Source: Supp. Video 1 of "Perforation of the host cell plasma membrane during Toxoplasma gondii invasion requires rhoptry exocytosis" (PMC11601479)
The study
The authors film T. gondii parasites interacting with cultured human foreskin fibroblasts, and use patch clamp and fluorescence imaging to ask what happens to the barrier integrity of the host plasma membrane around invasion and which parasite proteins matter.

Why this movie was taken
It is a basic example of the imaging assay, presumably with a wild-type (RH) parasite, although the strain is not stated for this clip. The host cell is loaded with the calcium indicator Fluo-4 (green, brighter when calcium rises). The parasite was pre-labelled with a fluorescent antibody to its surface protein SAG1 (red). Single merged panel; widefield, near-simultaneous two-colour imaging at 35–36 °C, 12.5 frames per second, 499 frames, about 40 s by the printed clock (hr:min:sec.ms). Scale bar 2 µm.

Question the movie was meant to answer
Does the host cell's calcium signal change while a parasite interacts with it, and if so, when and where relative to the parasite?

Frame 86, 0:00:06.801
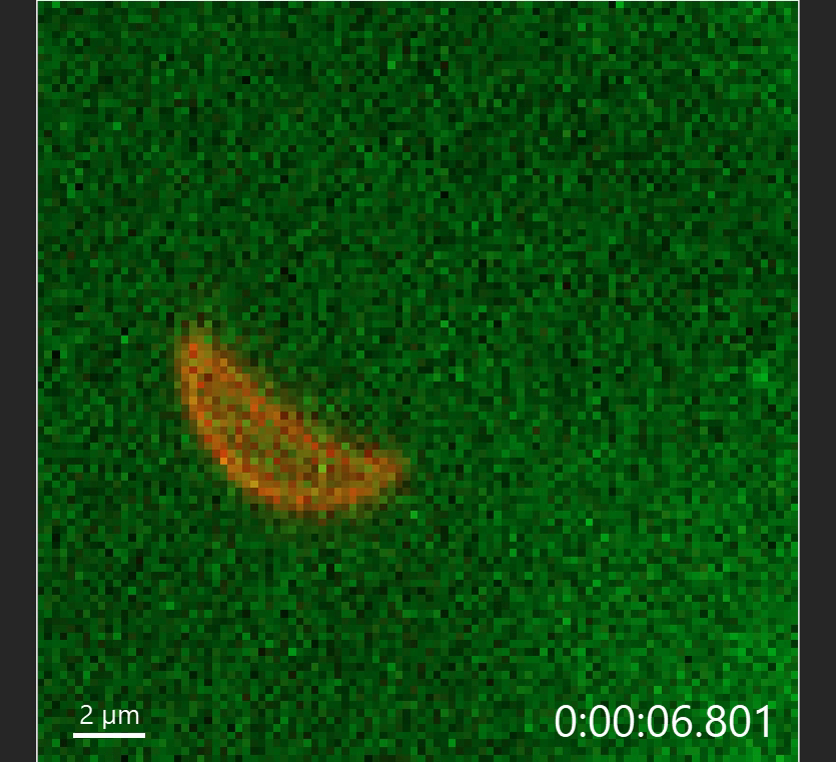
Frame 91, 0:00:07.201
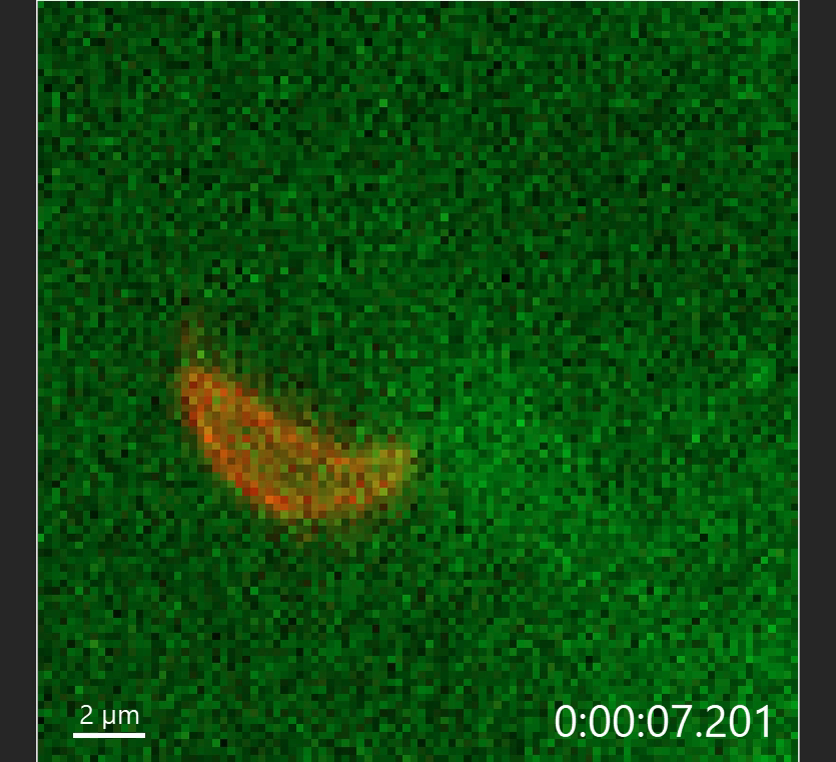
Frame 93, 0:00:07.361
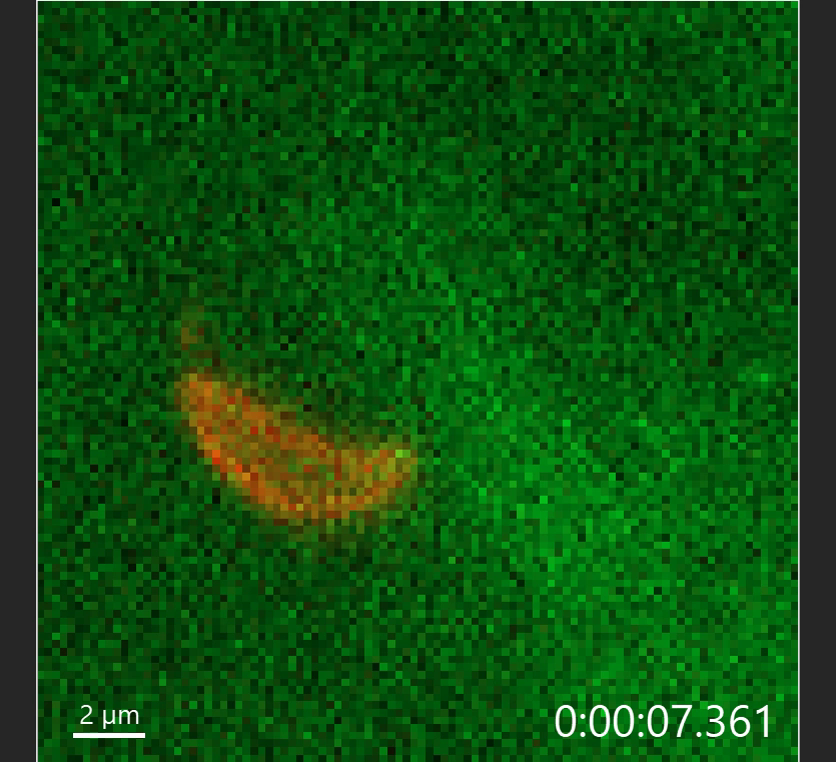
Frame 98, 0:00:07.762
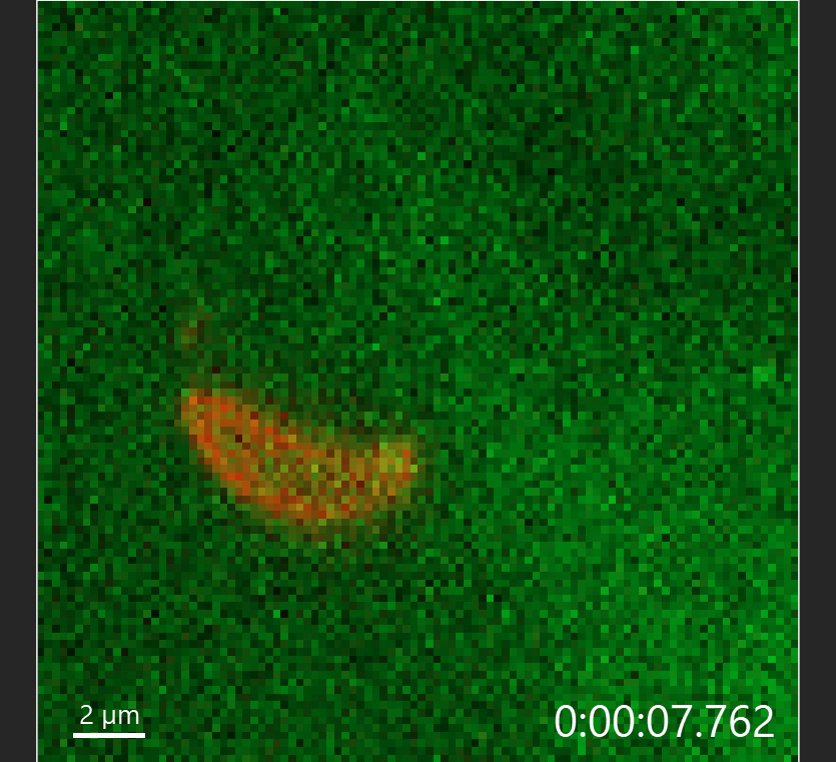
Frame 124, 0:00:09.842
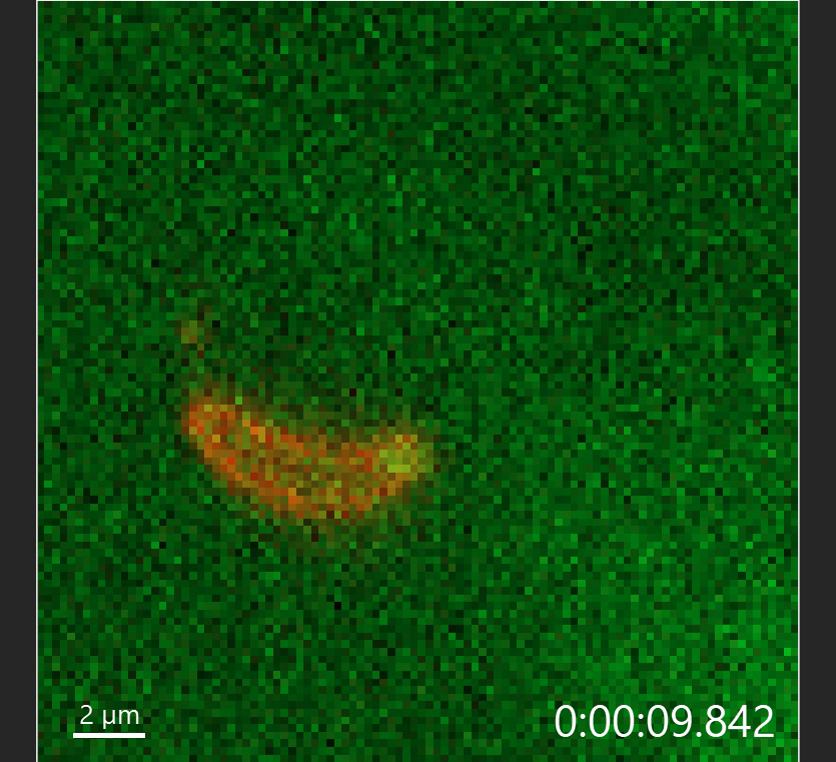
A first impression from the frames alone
The parasite's curvature reverses side during invasion, suggesting about half a turn about its long axis. Relative to the tail-to-apex direction, the gliding crescent is concave on one side until about 11 s. The concave edge flattens at about 12.5-14 s, just as entry starts. The faint internal outline from about 25 s to the end arches the opposite way. The Fluo-4-marked apex path agrees: before entry the tip curls toward the original concave side, whereas inside the host the apical signal bends the other way. Inference: a rigid curved cell rolling roughly 180 degrees as it passes the junction would explain flattening and then inversion, as if the helical gliding program continued through entry. Twisting is described at the end of invasion in other work, but here the roll would begin at its start. Bending imposed by host structures is an alternative.

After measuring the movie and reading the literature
Invading Toxoplasma reverses its bend, as already described
As this one Toxoplasma parasite enters a host cell its banana-shaped body ends up bent the opposite way, a change already measured in a study of 174 entries and linked there to rotation, but here the rear half does not roll when the front straightens.

The decisive test went against the proposed mechanism. If the curved parasite rolled as a rigid body from the start of entry, its rear should lose its curve as the whole body straightens. The NdP1-depleted parasite of media-4, which rolls over outside the cell and never enters, supplies the control: its rear curvature falls from about +0.10 per um through +0.03 to slightly negative, in step with the body (images). In the main movie the body straightens from +1.2 um to about zero between frames 105 and 206, but the rear 4 um stays at about +0.10 per um. The front changes first.

The observation itself holds in this one parasite. The outline is concave left before entry (+1.17 um, 1.13 to 1.20) and arched the other way at the end (-1.24 um, -1.28 to -1.21), visibly so in averaged images. The bright rear cap helps set the late value: an axis fit without it is not negative, although a column-wise midline of the internal part still curves right. The apical Fluo-4 dot fades before the turn and cannot confirm it.

Among four invasion movies including this one, flattening occurs in four but a clear lasting reversal in one; media-3 reverses transiently, media-6 weakly, media-7 not at all. The single non-invading parasite reverses fully outside the cell, so reversal does not require entry.

The cause is untested. Shortening of the visible body lowers the measured arch strongly once it is below about 6 um, though it does not explain the early loss. Label thickening on the concave side may contribute. I favour bending or twisting at the front, possibly followed by rotation after 16 s when the rear is hidden. I give a rigid half-turn from entry onset 10%.

The source paper says nothing on body curvature in the text searched. Its Fig. 1B nevertheless pictures a reversal, in DIC stills before, during and after entry. Supp. Fig. 8 shows this very clip, which is Supp. Video 3, but ends before the inverted stage.

The phenomenon is already published. Bichet and colleagues (PMC4316648, opened) tracked 174 entries and report a change in curvature sign accompanying screw-like rotation, then a second rotation at the end. What is left as new is small: a rear that holds its curve while the front straightens, in one parasite, without depth information.

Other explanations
(a) Front bends or twists at the junction while the rear slides along its own arc. For: rear curvature kept; the tail tip stays within about 0.2-0.4 um of the original midline (inferred). Partly against: simply removing the front of the pre-entry silhouette predicts +1.04 um at 6.80 um length and +0.16 at 5.64 um, while +0.39 at 6.78 and -0.10 at 5.74 are measured; shortening thus explains much of the late fall but not the early part, which needs front bending or label thickening.
(b) Label thickening on the concave side: the upper edge swells while the lower edge stays at row 130. It may account for part of the early flattening; about 10% as the whole account of the final reversal.
(c) Rigid long-axis roll from entry onset: disfavoured by a check.
(d) Internal outline is vacuole membrane or defocused label: Fluo-4 rims surround a dark interior inside the red outline, consistent with the parasite body; not excluded.
(e) Drift or splices: excluded.

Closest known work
PMC4316648 (Bichet 2014, BMC Biol; opened): nearest. Reports changes in body curvature linked with two rotations during entry, from apex tracking of 174 entries; the sign change accompanies the screw-like motion, with a second rotation at the end. Same: curvature reversal during entry and rotation as its proposed cause. Differs: apex trajectory and GFP/rhoptry marks at 1 frame/s rather than a surface-label outline at 12.5 frames/s; it says failed entries showed no curvature shift until the parasite got out, with few exceptions. Left over here: only that the rear held its curve while the front straightened, in one parasite.
PMC11631758 (opened): helical, circular and twirling gliding with body rotation; not entry.
PMC5101828 (opened): rotation of MyoA mutants imposed by host membrane.
PMC3906025 (abstract only): corkscrew paths in 3D gel.
End-of-invasion twisting: recalled only; not found.

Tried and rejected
Rigid roll from entry onset: tested against media-4 as positive control and disfavoured. My earlier estimate that a sliding fixed arc keeps +0.9 um was replaced by a silhouette truncation, which shows that shortening alone lowers the arch strongly below about 6 um. The first rear-segment fit (3.5 um, self-aligned axis) was noisy and cap-affected from frame 201; repeated with 4 um, a fixed axis and bootstrap. Axis fit of the late outline without the cap gave unstable, mostly positive values. The Fluo-4 dot as proof of the rightward bend: rejected, it fades first. Not runnable: roll angle, as there is no off-axis mark or z-stack.

